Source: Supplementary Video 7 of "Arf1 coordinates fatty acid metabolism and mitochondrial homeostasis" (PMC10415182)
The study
The authors ask what Arf1, best known for vesicle formation at the Golgi, does in mitochondrial dynamics and lipid metabolism, using budding yeast and human cells.

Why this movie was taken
It is one of four movies (Videos 5–8) comparing wild-type yeast with yeast in which the ARF1 gene is deleted (∆yarf1), each at 23 °C and after a shift to 37 °C. This one is ∆yarf1 at 23 °C. The mitochondrial protein Tom70 is fused to mCherry and shown in greyscale, so bright signal marks mitochondria; no other marker is shown. Printed labels give the arrow code: yellow for fusion, white for fission; the arrows were added by the authors. The methods give about 2 min of sequential imaging per movie; the frame interval is not stated, and no clock or scale bar is visible in the frames supplied. Many frames are repeats, and the first and last frames look different, so the file may join several clips (unsure).

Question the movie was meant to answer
Do mitochondria fuse and divide in cells without ARF1 at 23 °C, how often, and what shapes do they have?

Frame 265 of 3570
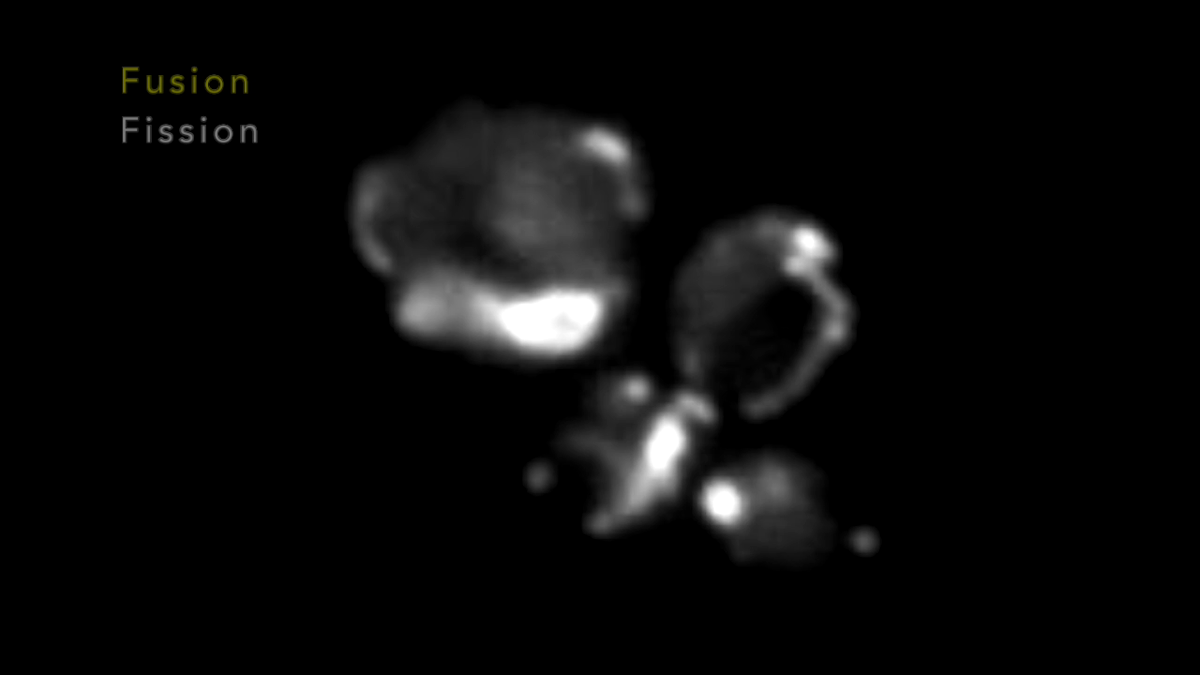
These are the mitochondria of budding yeast lacking ARF1, outlined by Tom70-mCherry, an import receptor in the outer membrane. In wild-type yeast, mitochondria typically form a branched tubular network beneath the cell cortex. Fzo1 and Mgm1 fuse the outer and inner membranes, while the dynamin Dnm1, recruited through Fis1 and adaptors, divides the tubules; the balance sets network shape. Arf1 recruits coats at the Golgi, and its close paralogue Arf2 probably keeps these cells alive. The test is whether, at 23 °C, mitochondria without Arf1 can still join and divide.

The starting network is uneven. One large cell holds much of its mitochondrial mass in a thick clump along one side, with only thin, apparently separate pieces elsewhere at its edge. Its neighbour keeps a slender cortical tubule ending in a bright knob, curving around a dark interior that is probably vacuole. Nearby, smaller cells or buds contain a thick rod with fine extensions and compact round bodies. The clumps could be swollen mitochondria or tubules packed too closely to resolve, and apparent gaps may be bridged by faint or out-of-focus tubules. Without a wild-type comparison here, these shapes cannot be pinned on Arf1 loss, and one frame cannot show fusion or fission.

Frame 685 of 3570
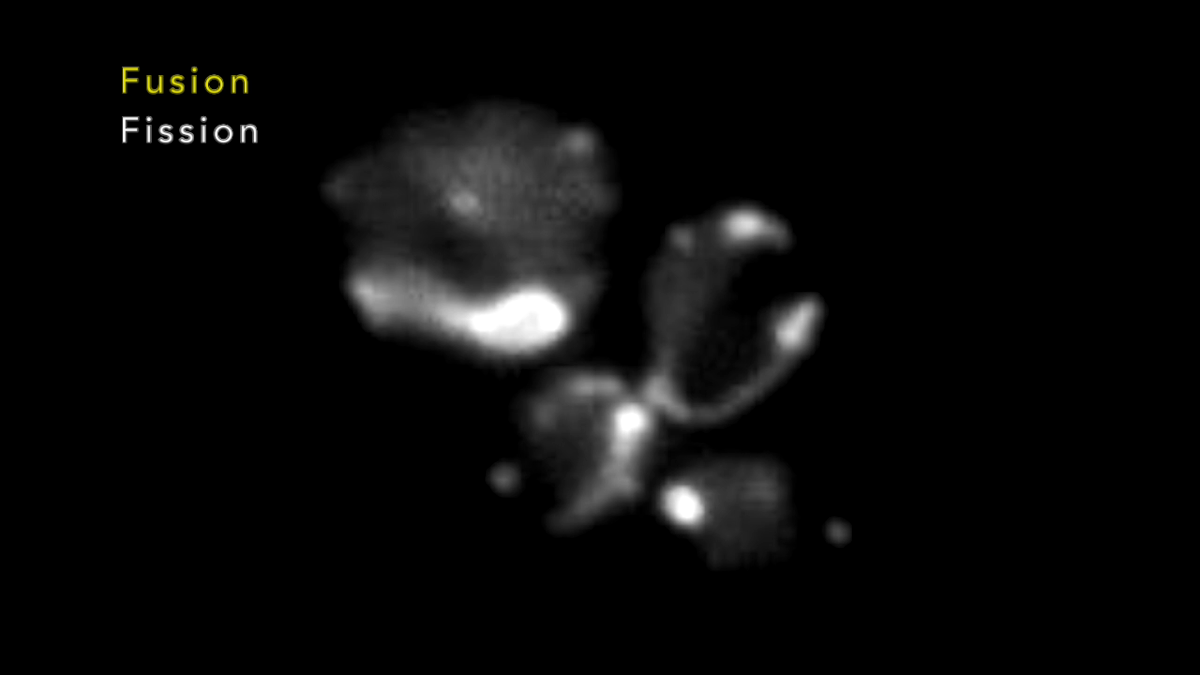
Mitochondria without Arf1 can still join at 23 °C, and the slender-tubule cell both loses and gains connections here. Its cortical tubule thins along the flank, where the authors mark a fusion, and parts from the mitochondrion at the cell's far end. A short piece then lies apart from a blurred lower segment, and the two next appear as one tapered body, consistent with fusion. The far-end gap lasts. It could be Dnm1-driven fission, though no fission arrow appears, and a tubule leaving focus could look similar.

The rejoined tubule then extends a thin tip along the cortex to mitochondrial material near the smaller neighbour, where a second fusion is marked, and the link persists. Fzo1 and Mgm1 probably merge the membranes, but Tom70 alone cannot prove that contents mix. If this junction is a bud neck, the tubule may connect mother and bud.

The large cell keeps its clump, but a rod appears across its interior, its tip reaching the clump, just as one edge piece fades. The rod then shortens to a small central spot. A tubule on the upper or lower cortex probably swung into view there, so the fading edge pieces need not have been lost.

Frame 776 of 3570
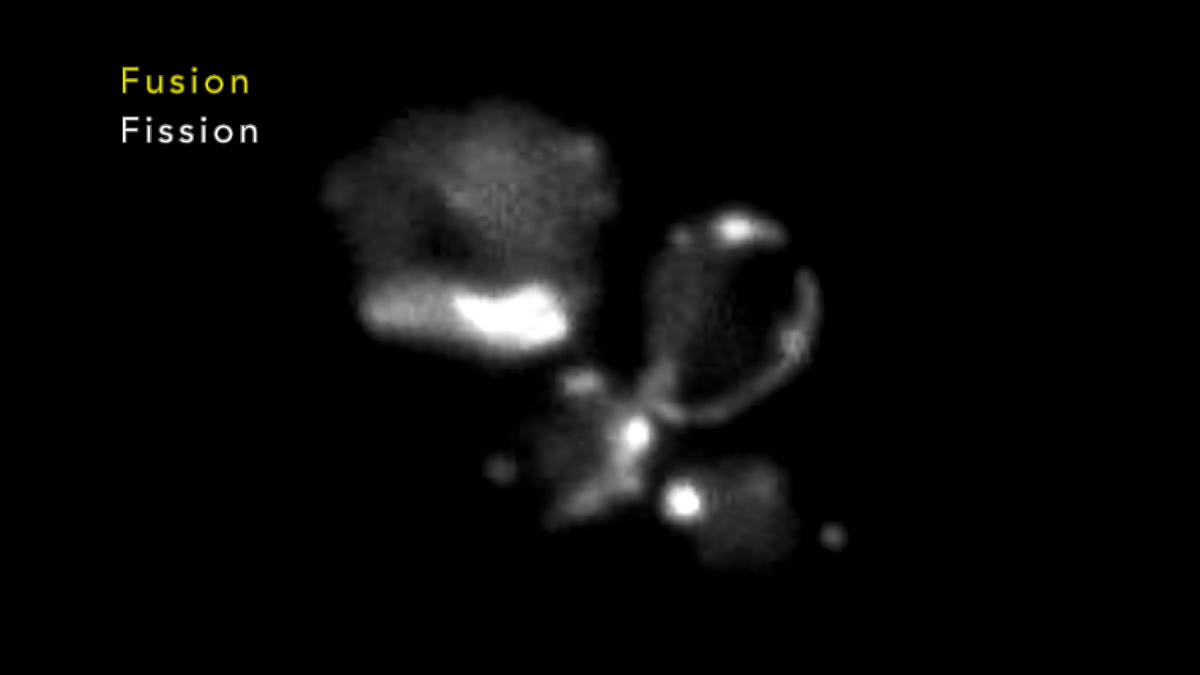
The rejoined mitochondrion in the slender-tubule cell is now remodelling more than it is exchanging partners. Its knobbed end stays compact at first, then late in the interval draws out into a thin tip along the cortex, while the knob shrinks and dims. This suggests that membrane stored in the swelling is spread into tubule, although part of the knob may have tilted out of focus. In budding yeast, such movements usually depend on actin, which is probably the case here. The tip approaches the far-end mitochondrion, but a gap remains, so this is not yet fusion.

In the smaller neighbour, the arched upper mitochondrion parts into a compact piece, set off from the bright rod, and a fainter one on the opposite flank that then dims. Fission could explain this, as could part of the arch retracting or leaving focus; no arrow marks it. The large cell keeps its clump while the small spot in its interior fades, so one strain at 23 °C contains both a plastic tubule and a persistent mass.

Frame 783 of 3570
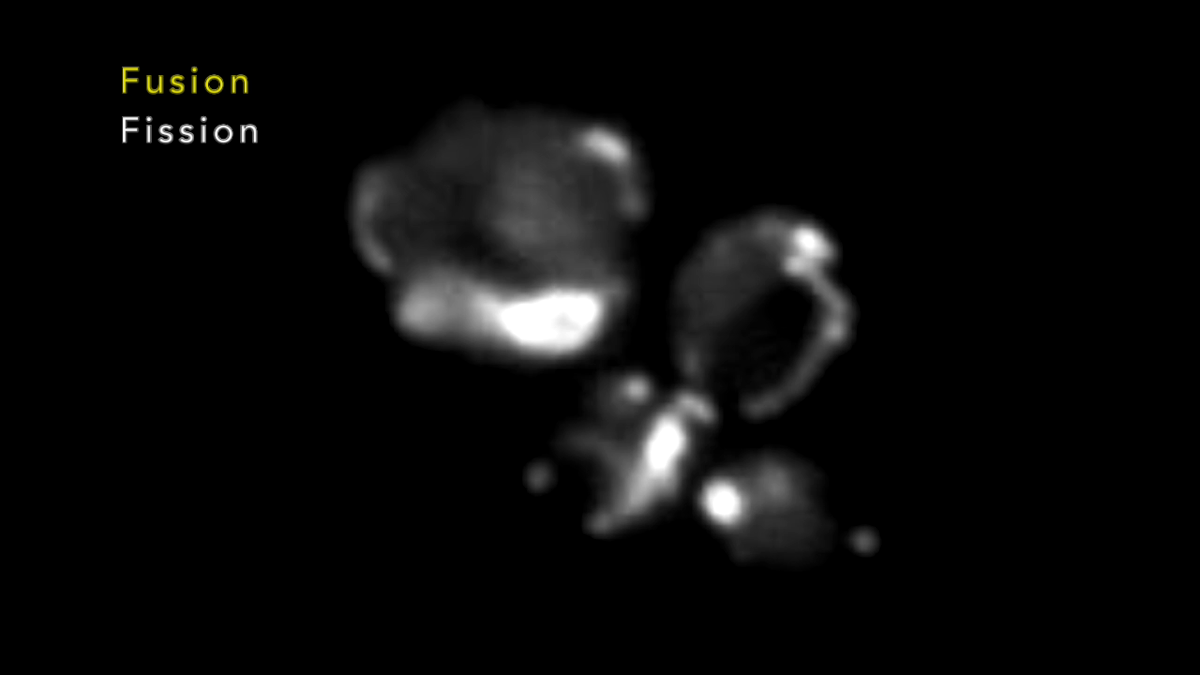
The mitochondria have not undone their fusions. The movie has almost certainly jumped back to its starting state, so this interval shows no new biology. Every cell shifts together within a couple of frames and looks sharper. The large cell regains its edge pieces, and the slender tubule again ends in a bright far-end knob, with a gap between its lower end and the smaller neighbour. That is the arrangement described at the start, and fission could not rebuild all of it at once. Events marked in a replay should not be counted twice.

The jump puts start and end side by side. Over the run, the slender-tubule cell lost continuity with its far-end mitochondrion and gained a link toward the neighbour, so mitochondria without Arf1 changed partners rather than simply fragmenting or joining up. The blurrier end state makes the lost connection less certain. The large cell's clump is present at both ends, so it outlasts this remodelling.

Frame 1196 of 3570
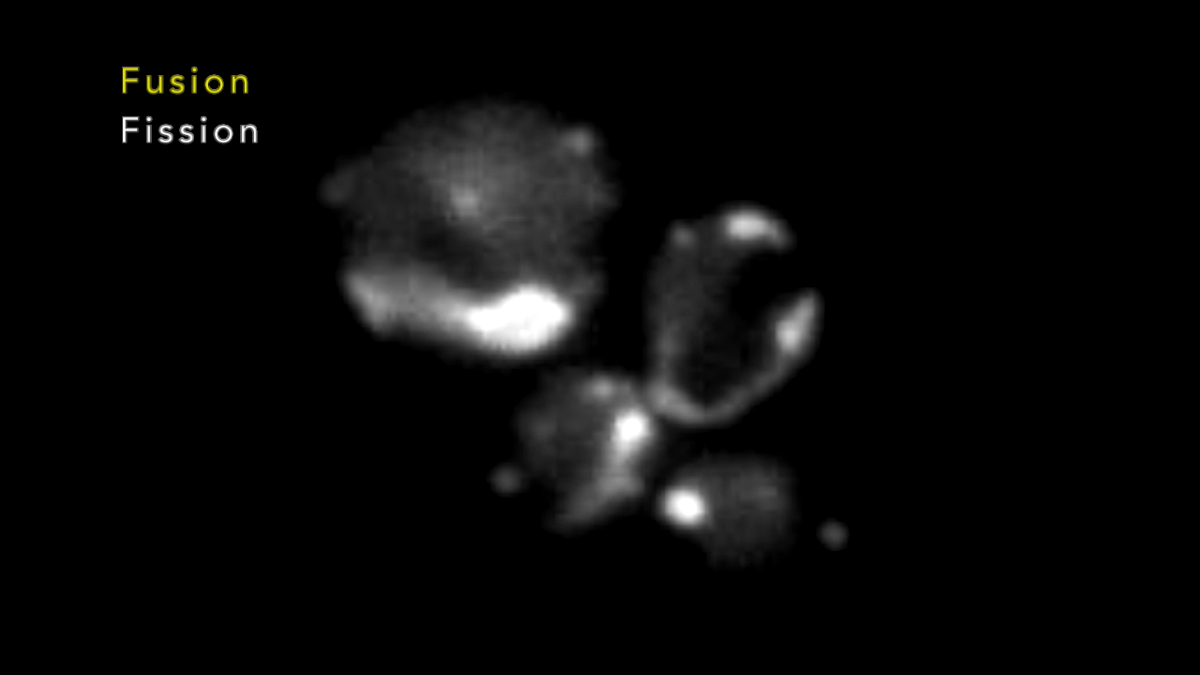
This replay highlights another fusion: the hook-shaped mitochondrion between the two cells joins a faint tubule along the slender-tubule cell's opposite flank. A gap separates them at first; then the faint tubule reaches the hook, and they stay continuous. The hook, which touched the neighbour's bright rod, rounds up and a gap opens between them, but only briefly: hook and rod meet again before the interval ends. With no arrow on either step, this looks more like two overlapping or abutting mitochondria shifting than division and refusion.

The cortical tubule breaks at about the same time as the hook gains its new link, and later rejoins and extends to this junction as in the first run, so those steps are not new events. Together the joins make a nearly continuous arc around the probable vacuole, still open near the far end. Because the hook gathers both flank tubules of the slender-tubule cell, it probably belongs to that cell, but its renewed contact with the rod leaves a connection through a bud neck possible. Without Arf1, therefore, one mitochondrion can apparently gain several connections in quick succession, probably through Fzo1 and Mgm1, while the large cell's clump persists.

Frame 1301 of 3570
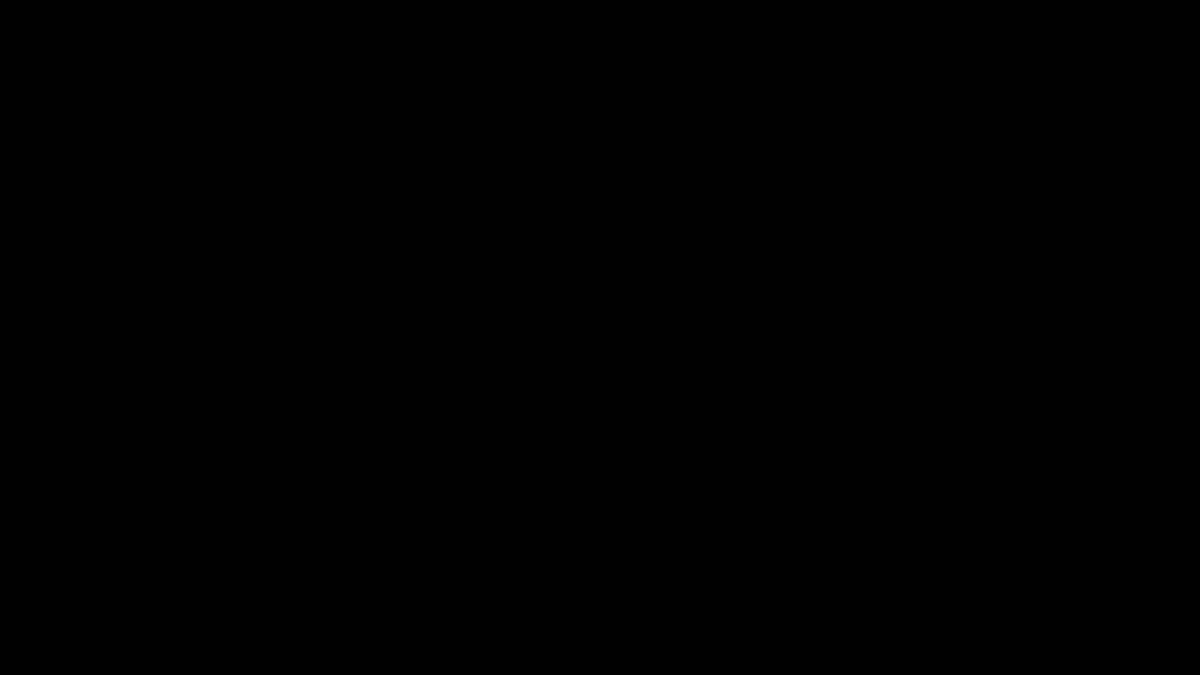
The smaller neighbour's mitochondria lose connections here, while the slender-tubule cell keeps its recent join. This is still the replay, so the changes match the end of the first run and add no new events. The neighbour's arch briefly spans from the rod to a faint piece on the opposite flank. It then resolves into a compact body with gaps on both sides, and these gaps last. Division, probably by Dnm1, fits this better than retraction alone, though part of the arch may have left focus. No fission arrow marks it.

The rod lengthens along its tail, and the swollen end of the rejoined flank mitochondrion again draws into a thin tip, pointing toward the far-end mitochondrion without closing the arc. In the large cell, the clump's dense core elongates while its dimmer flank stays attached, so the mass can change shape without visibly dispersing.

The sequence then fades to black, labels included: an edited ending, not loss of Tom70-mCherry or mitochondria.

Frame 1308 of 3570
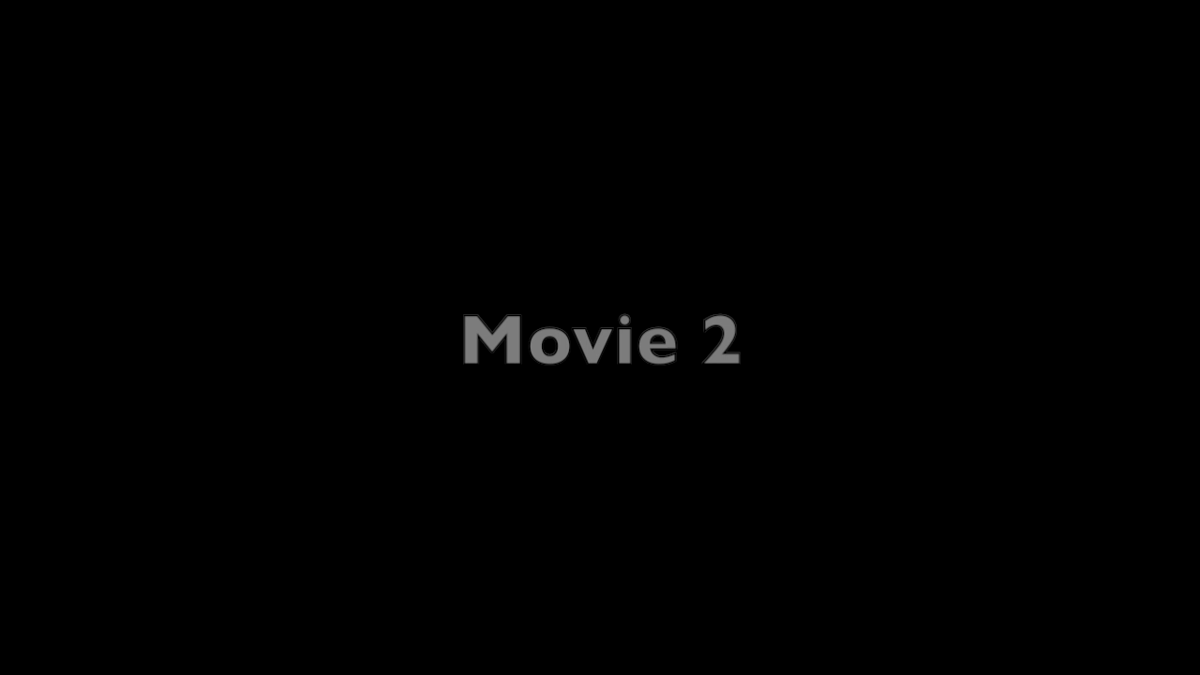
No mitochondria are in view during this interval, so the cells tell us nothing new; a title card, "Movie 2", separates the first recording from a second one. This settles that the file joins separate clips, and the earlier jump back to the start was a replay within the first.

The first clip leaves a one-sided tally: cells without Arf1 at 23 °C showed several marked fusions, while the candidate divisions carried no arrow in the frames seen. That does not mean Dnm1-driven fission is impaired, because one short recording of a few cells can easily miss it. If the second clip shows other cells of the same strain, as is likely, it can test whether marked fissions occur and whether the thick, persistent clump recurs or was peculiar to one large cell. Shapes and connections should be read afresh there, not as a continuation of these cells.

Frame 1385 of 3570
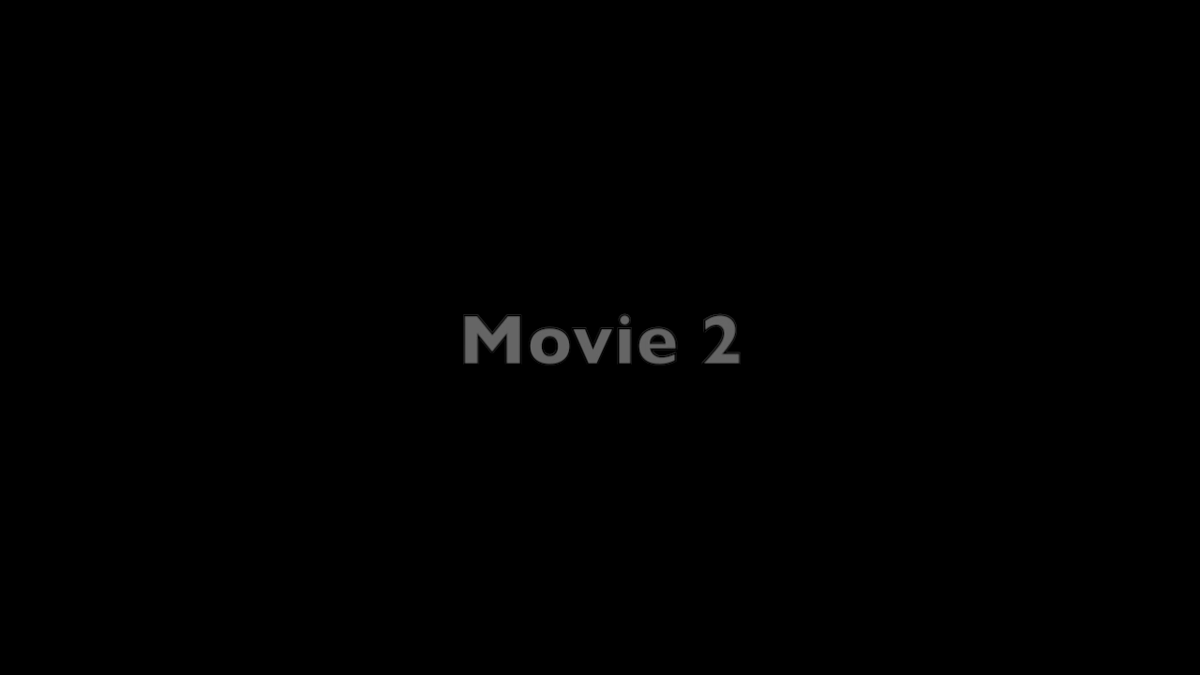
No cells or mitochondria are in view in this interval; the title card for the second recording only brightens and fades, so the mitochondria lacking Arf1 show nothing new. The evidence still rests on the first recording: several fusions marked by the authors, possible divisions without arrows, and one large cell with a lasting clump.

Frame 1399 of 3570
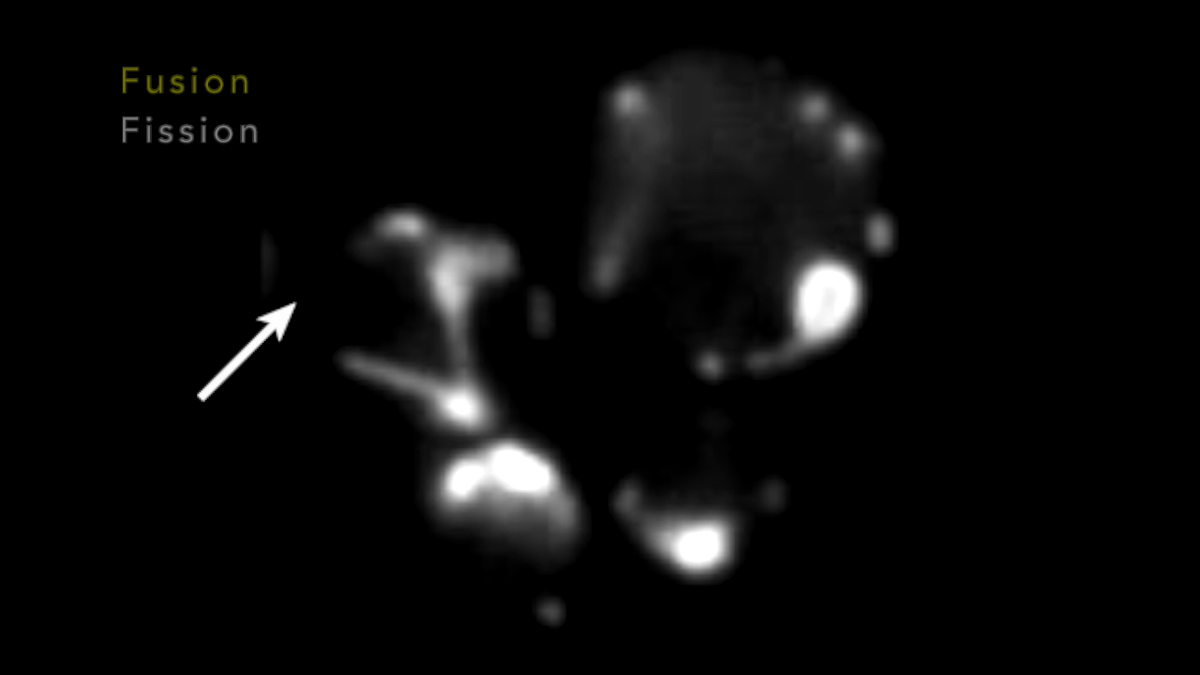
The second recording opens on a different set of cells, presumably of the same ARF1-deleted strain, and for the first time the authors mark a fission. The white arrow points to the flank of a cell with a branched network, at a gap between the upper mitochondrial material and a slender tubule that meets another tubule at a bright junction. The gap is already open and nothing moves here, so the division itself, probably by Dnm1, has not been witnessed; the arrow may mark a break still to be shown.

Compact masses recur: the large cell has a bright globular body with a short tail, and the cells below hold thick bodies. The clump is therefore not peculiar to one cell, although saturated signal may exaggerate its size. The large cell's separate peripheral spots could be fragments or cortical tubules cut in cross-section. Without Arf1, branched tubules and compact masses therefore coexist at 23 °C.

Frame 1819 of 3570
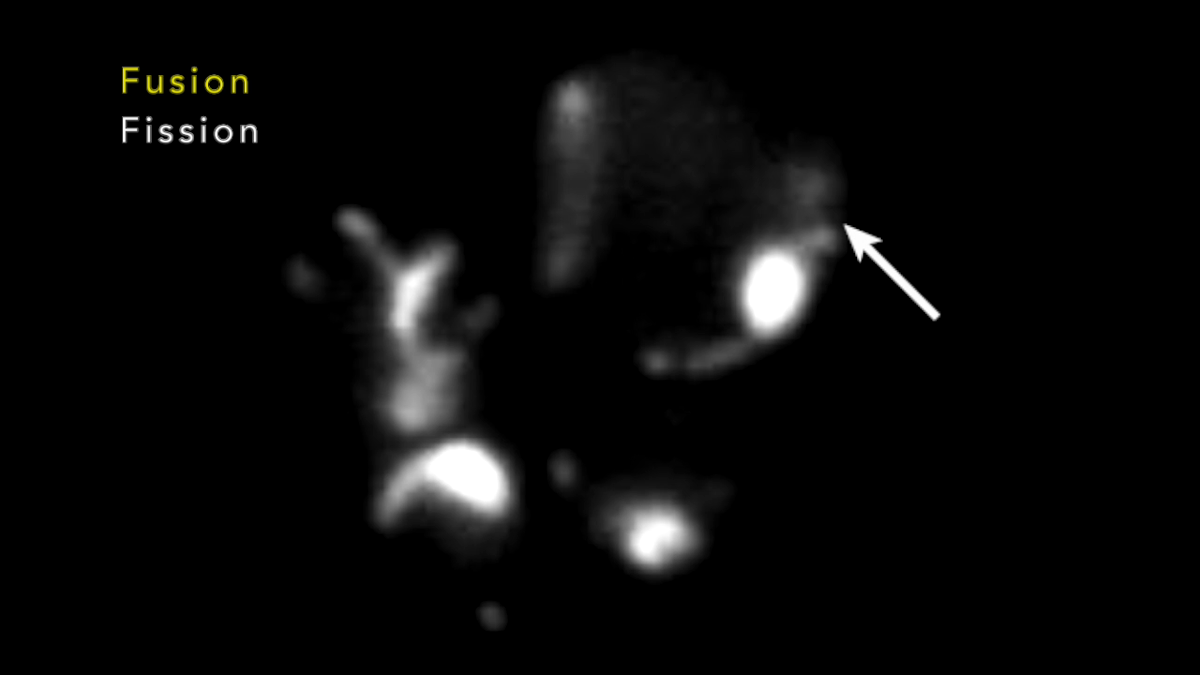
Mitochondria without Arf1 can divide at 23 °C: two marked fissions now play out, balancing the joins in the first recording. In the branched-network cell, a small faint body comes to lie apart beside the upper network. The slender tubule curls along the cortex, reaches this body and runs continuous with it for about five successive images. The link then dims and breaks where the white arrow points; the body is isolated again, while the tubule shortens back to the junction, which becomes a diffuse mass. The marked division thus undoes a brief, unmarked joining rather than cutting off the tubule's own tip, and the first arrow anticipated it. Because the body and the tubule's end are dim, lost focus may exaggerate both gaps.

In the large cell, separate peripheral spots become a short rod, either by fusing or because one cortical tubule came into focus. The rod bends until it touches the globular body, then splits at the second arrow; one piece stays against that body and the other dims. Dnm1 probably makes both cuts. The globular body barely changes, so division here occurs in thin tubules and leaves the compact mass intact.

